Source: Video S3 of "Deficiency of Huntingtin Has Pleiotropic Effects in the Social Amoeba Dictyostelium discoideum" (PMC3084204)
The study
The authors disrupt hd, the single Dictyostelium gene related to the human Huntington's disease gene, and compare mutant and parental cells during growth, osmotic stress and the development that starvation triggers.

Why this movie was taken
It is the wild-type reference for early development, to be compared with films of hd-null cells. Wild-type (AX3) cells had their growth medium removed and were submerged under KK2, a non-nutrient, low-ionic-strength phosphate buffer; the text gives the plating density as 1×10^5 cells/cm2. Single brightfield view, greyscale, with no fluorescent marker and no reporter for cAMP, so any signalling between cells must be inferred from their appearance and movement. Images were taken every 15 s over 6 h; the clip is said to represent the period between 5 and 6 h, played at 50 ms per frame. The file has 180 frames, which at 15 s would be about 45 min, so the exact span is uncertain. No clock or scale bar is visible in the frames supplied.

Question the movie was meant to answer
How do the appearance, movement and arrangement of starved wild-type cells change over this period, if at all?

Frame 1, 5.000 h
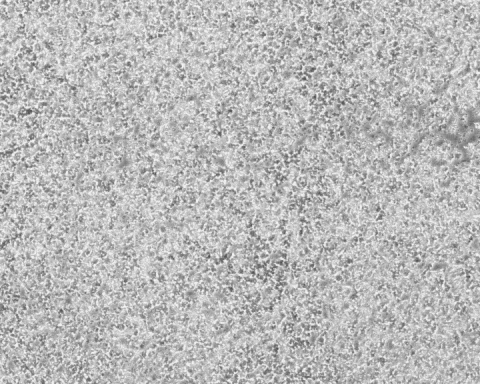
These are thousands of Dictyostelium amoebae, starved under buffer and about five hours into the switch from solitary feeding to collective development. From other work, starvation induces adenylyl cyclase ACA, the cAMP receptor cAR1 and secreted phosphodiesterase. A cell that senses cAMP makes and releases more, then adapts, while phosphodiesterase clears the signal so that it can respond again. Pulses therefore relay outward every several minutes, and cells polarise and crawl inward toward the source. Changes in cell shape as a wave passes can alter brightfield contrast, so travelling bands would be indirect evidence of relay. Later, adhesion helps cells join into head-to-tail streams that feed mounds. The film sets the wild-type standard for judging whether cells lacking huntingtin signal, move and gather normally.

At this moment the population is still largely dispersed: the amoebae form a nearly continuous lawn with no mounds. Darker, loosely grouped patches of grainy cells probably reflect local differences in cell shape or crowding, but a single frame cannot show whether they belong to a wave. A branched dark feature at the lawn's edge of view lacks this cell grain, so it is probably a first patch of ground that cells are leaving, although an early stream or material out of focus is not excluded; the direction of cell movement beside it would tell.

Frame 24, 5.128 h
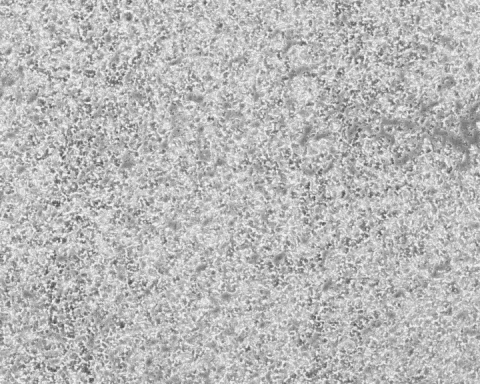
The amoebae are relaying periodic signals across the lawn. The dark patches at 5.000 h now prove to be part of a travelling band: it sweeps away from the edge of view that holds the branched feature and is followed by at least two more, so any given region darkens a little more than every 4 minutes. The bands travel more than fifty times faster than the cells creep, so a changing cell state is moving, probably a shape change triggered by cAMP. Cells behind each front are presumably adapted and briefly unresponsive, which would keep the wave running outward, while phosphodiesterase resets them for the next pulse.

The cells answer each pulse by moving against it. As a band passes, the cell layer surges several-fold faster toward the edge the bands come from, then nearly stalls. In other work, cells likewise step toward the source while cAMP is rising (PMC6478855), so the source probably lies beyond that edge. The branched feature persists, its arms thicken and join, and the cell layer splays to either side of it instead of running along it. This favours ground being vacated over an early stream. Small smooth dark spots elsewhere are probably similar first gaps. Single-cell paths are not resolved, and most of the lawn remains dispersed.

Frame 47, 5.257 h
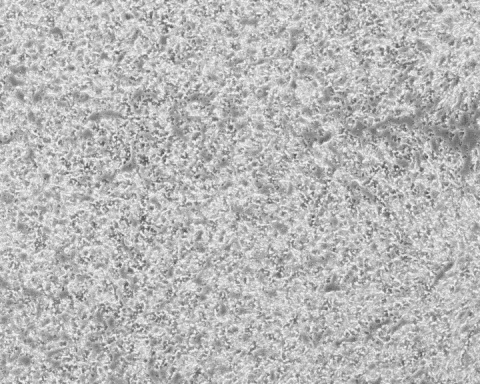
The amoebae are now turning repeated signals into lasting cell organisation. Dark bands still sweep away from the branched feature's edge of view about every 4 minutes, so relay continues. The cells surge the opposite way as each band passes, and the lawn is left slightly more clumped. The branched feature remains as successive bands pass. Its separate arms merge into a continuous smooth strip, widest at the edge of view, while the cell layer on its two sides creeps away from it, so it is better read as ground being vacated than as a stream. Next to it, the lawn becomes streaked as cells apparently elongate and align along their direction of creep, as expected if they are orienting to the signal, although individual paths are still unresolved.

Further out, small smooth dark spots persist and some lengthen. These are probably local gaps opening between cells as they begin to clump. In other work, cAMP pulses induce the adhesion protein csA, and ACA enriched at the cell rear helps cells line up head to tail (PMC5445419); either could hold neighbours together as gaps open, but neither is visible here. Most cells remain in the lawn, and there is no mound in view.

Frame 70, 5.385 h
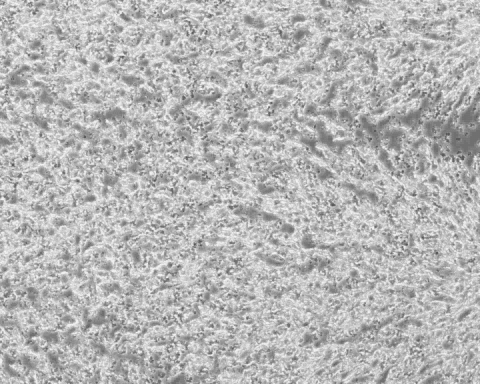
The amoebae are aligning while relay continues: speckled bands still cross the lawn away from the branched feature's edge of view, but become harder to pick out as the texture coarsens. Persistent streaks now fan out around that feature and have sharpened steadily since the last note, as expected of polarised cells moving in chains. The alignment is spreading into the rest of the lawn, where small gaps lengthen and the cells between them begin to form short ridges, so repeated pulses are probably reorganising cells over a wider area.

The branched feature is opening into a small clearing. Its interior is smooth with scattered dots, probably stray cells, and the cell texture around it is aligned. The streaks on its two sides diverge toward the outer edge of view, and the cell layer creeps along them in that direction, up one side and down the other, so the clearing marks a parting line between cells drawn to different off-view targets. Cells in the far lower corner creep along a third, steeper heading. Single-cell paths remain unresolved, and no mound is visible.

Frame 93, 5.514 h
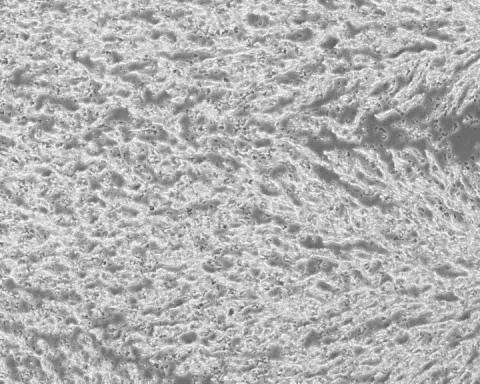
The amoebae are leaving open ground as they gather into streams. The branched feature is now clearly a clearing: its smooth floor widens and holds only scattered cells, while cell-covered strands draw together at its margins. Long gaps open beside it, and from about 5.45 h similar gaps spread through the lawn, leaving the streams as textured ridges between them.

The ridges below the clearing and those rising from the lawn's lower part converge toward the near edge of view, whereas ridges above the clearing slant away from them. The cell layer creeps along both sets toward that edge, so cells are draining to two off-view places with the clearing as their divide. These may be two centres, or two large streams leading to one. Another gap widens at the far lower corner, where cells head off more steeply. Chemotaxis plus cell-cell adhesion would explain this coarsening.

Dark banding fades as the ridges sharpen, yet relay apparently continues: faster cell movement still sweeps the lawn about every 4 minutes in the same direction as the earlier bands, and cells surge against it. No mound is visible.

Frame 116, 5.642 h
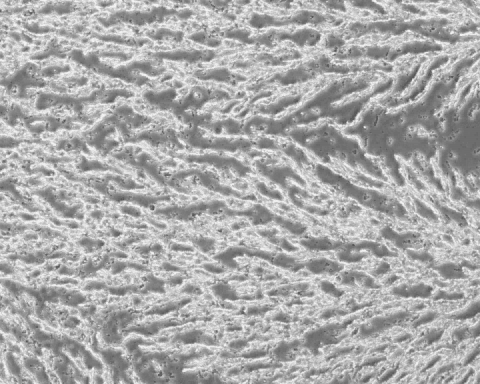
The amoebae are condensing into a field-wide network of streams. Small gaps lengthen and join, most obviously after about 5.58 h, leaving continuous, sharply bordered ridges. Gaps shift slowly toward the near edge of view with the creeping cell layer while they enlarge, so cells are probably moving along the ridges as well as sideways into them. Self-reinforcement could drive this: a denser ridge releases more cAMP, attracts nearby cells and becomes denser, while adhesion holds it together.

The clearing reaches deeper into the lawn through a chain of gaps, and ridges splay from both sides of it, strengthening the idea of a divide. Rounded or isolated cells remain on its floor, perhaps stragglers or cells less responsive to the signal. Steep ridges beside the far lower clearing meet the lawn at another angle, and cells there creep along them, suggesting a further catchment.

Dark bands are no longer clear, but two more waves of movement cross the network in the original direction, a little under 4 minutes apart. Each drives cells forward roughly two to three times faster than between pulses, so signalling is probably still pacing the streams. Single-cell paths are unresolved, and no mound is visible.

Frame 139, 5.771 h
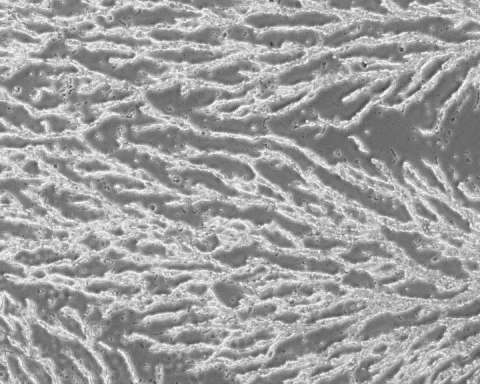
The amoebae are consolidating the fine network into fewer, cleaner streams. Gaps steadily widen and fuse around nearly fixed positions while the cell-covered ridges between them narrow and gain smooth borders, as expected if cells creep along the ridges, pull sideways into neighbouring streams and adhere there. The central lawn lags and still holds many small gaps.

Cells are also leaving the large clearing. A loose group on its floor becomes a curved tail joined to a stream on the margin by about 5.70 h, suggesting that some stragglers are recruited after all, probably by cAMP from nearby streaming cells. At about the same time a strand linking the clearing's two margins parts from the upper one, and soon from the lower, leaving a short isolated strand as cells on either side draw apart. Short chains and isolated cells remain.

Flow is one-way across most of the view: cells creep toward the edge where streams from both sides merge into a broad, dense trunk. At the opposite edge, a fork is therefore probably a split, where arriving cells divide to pass above or below the clearing. Weaker waves of movement still run outward against this flow, a little under 4 minutes apart. No mound is visible.

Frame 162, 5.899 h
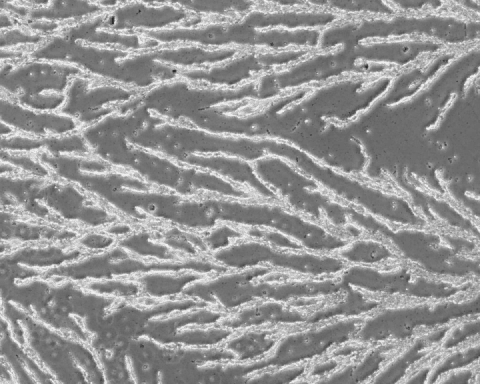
The amoebae are sorting the network into separate, tapering streams by breaking the links between them. The lagging central lawn catches up as its small gaps fuse, and several strands now end in free, blunt tails with open ground behind them. Near the broad trunk, a cell bridge between two gaps thins and parts after about 5.88 h, leaving a pointed tail on the trunk side. Cells probably leave such links when pulled toward different streams or when the supply from upstream runs out, while adhesion keeps the remaining files together.

Most tails below the large clearing point away from the trunk, as expected of the rear ends of files creeping toward it, and a gap now separates them from the fork at the far edge. Cells at that fork creep the same way, so its branches are probably diverging supply lines to the two sides of the clearing. A strand above the clearing has also come loose from its stream. On the clearing floor, an isolated strand bends until its end nearly meets a marginal stream, so recruitment probably continues; scattered cells remain. Faint waves of movement still pass outward a little under 4 minutes apart, and no mound is visible.

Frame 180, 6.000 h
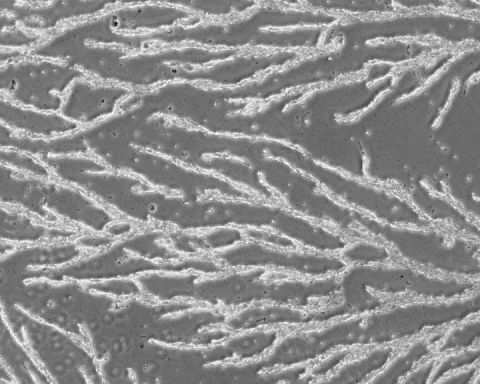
The amoebae are shortening their streams from the rear as cells move up and, probably, the supply behind them runs out. Free tails on both sides of the large clearing withdraw toward the edge of view that holds the broad trunk, those below the clearing toward the trunk itself and those above it away at an angle, while tails in the far lower catchment withdraw along a different heading. The withdrawals match the creep of the cell layer inside the streams, which shows net flow toward off-view targets, although single-cell paths remain unresolved.

Links keep failing: a looped bridge in the central lawn loses one arm by about 5.93 h and the other near the end, leaving a short isolated strand. A neighbouring strand parts at about 5.97 h, its leading half apparently moving on while the trailing half lags. At the far fork, the link to the lower branch thins and parts by about 5.95 h, so the streams passing above and below the clearing are separating there. Side branches along the clearing margin merge, and the strand on its floor now touches the margin.

Over this clip, wild-type cells pass from a pulsing lawn to cohesive streams; no mound forms in view.

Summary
Starved Dictyostelium amoebae gather by relaying a chemical signal. From other work, each cell that senses cAMP releases more and then adapts, while phosphodiesterase clears the signal; chemotaxis and adhesion then draw cells into streams. At 5.000 h the cells form a nearly continuous lawn. By 5.128 h, dark bands cross it every 4 minutes or so on the label clock, too fast to be crawling cells, so a cell state, probably shape, is propagating. Cells surge against each band, toward its presumed source, and nearly stall between bands. From about 5.26 to 5.39 h the cells become streaked and aligned. The dark bands fade by about 5.5 h, but waves of cell movement keep the same direction and rhythm, weakening with time. Between about 5.45 and 5.58 h gaps open across the lawn, leaving cell-covered ridges that become a field-wide stream network by 5.642 h. Gaps then fuse while streams narrow. By 5.899 h some links have broken, and by 6.000 h free tails are withdrawing with the flow toward off-view targets. Many streams stay linked, and no mound forms in view.

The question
The movie clearly answers how the arrangement changes: a dispersed lawn (5.000 h) becomes streaked and patchy (5.257 h), opens into gaps and ridges (5.514 h), forms a network (5.771 h) and ends as cohesive, tapering streams (6.000 h). It answers appearance partly: travelling contrast bands are followed by streaks suggesting elongated, aligned cells, but single-cell shape is poorly resolved. Collective movement is answered: the cell layer creeps in pulses against the waves, parting around the large clearing. Individual paths cannot be followed, and true speeds are unknown without a scale bar. cAMP relay is inferred. Timing is uncertain: at 15 s per frame, the clip lasts about 45 min and the wave period is about 3 min. The companion hd-null film shows no comparable travelling bands or net creep.

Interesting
1. Waves sweep away from the edge of view toward which cells creep, and movement waves outlast the dark bands. Their interval shortens from about 4.4 to 3.7 minutes on the label clock; in other work the period also falls as aggregation proceeds (PMC6478855). These features are clear, but whether the streams parting above and below the clearing lead to two centres or to one source is not. A wider field with a cAMP FRET reporter and tracked cells would test it.

2. Gaps first shift slowly with the creeping cells, then widen and fuse around nearly fixed positions, so cells probably join streams sideways as well as end to end. The gaps are clear; the self-reinforcing cAMP and adhesion mechanism is a guess. Tracking sparsely labelled cells would test the sideways movement, and csA-null cells or uniform cAMP would test the mechanism.

3. Scattered cells remain on the cleared ground while a strand there reaches a marginal stream. Their presence is clear, but whether they respond weakly, adhere poorly or simply lie far from a signal is unknown. Giving labelled stragglers local cAMP pulses, and comparing their cAR1 and csA with streaming cells, would distinguish these.

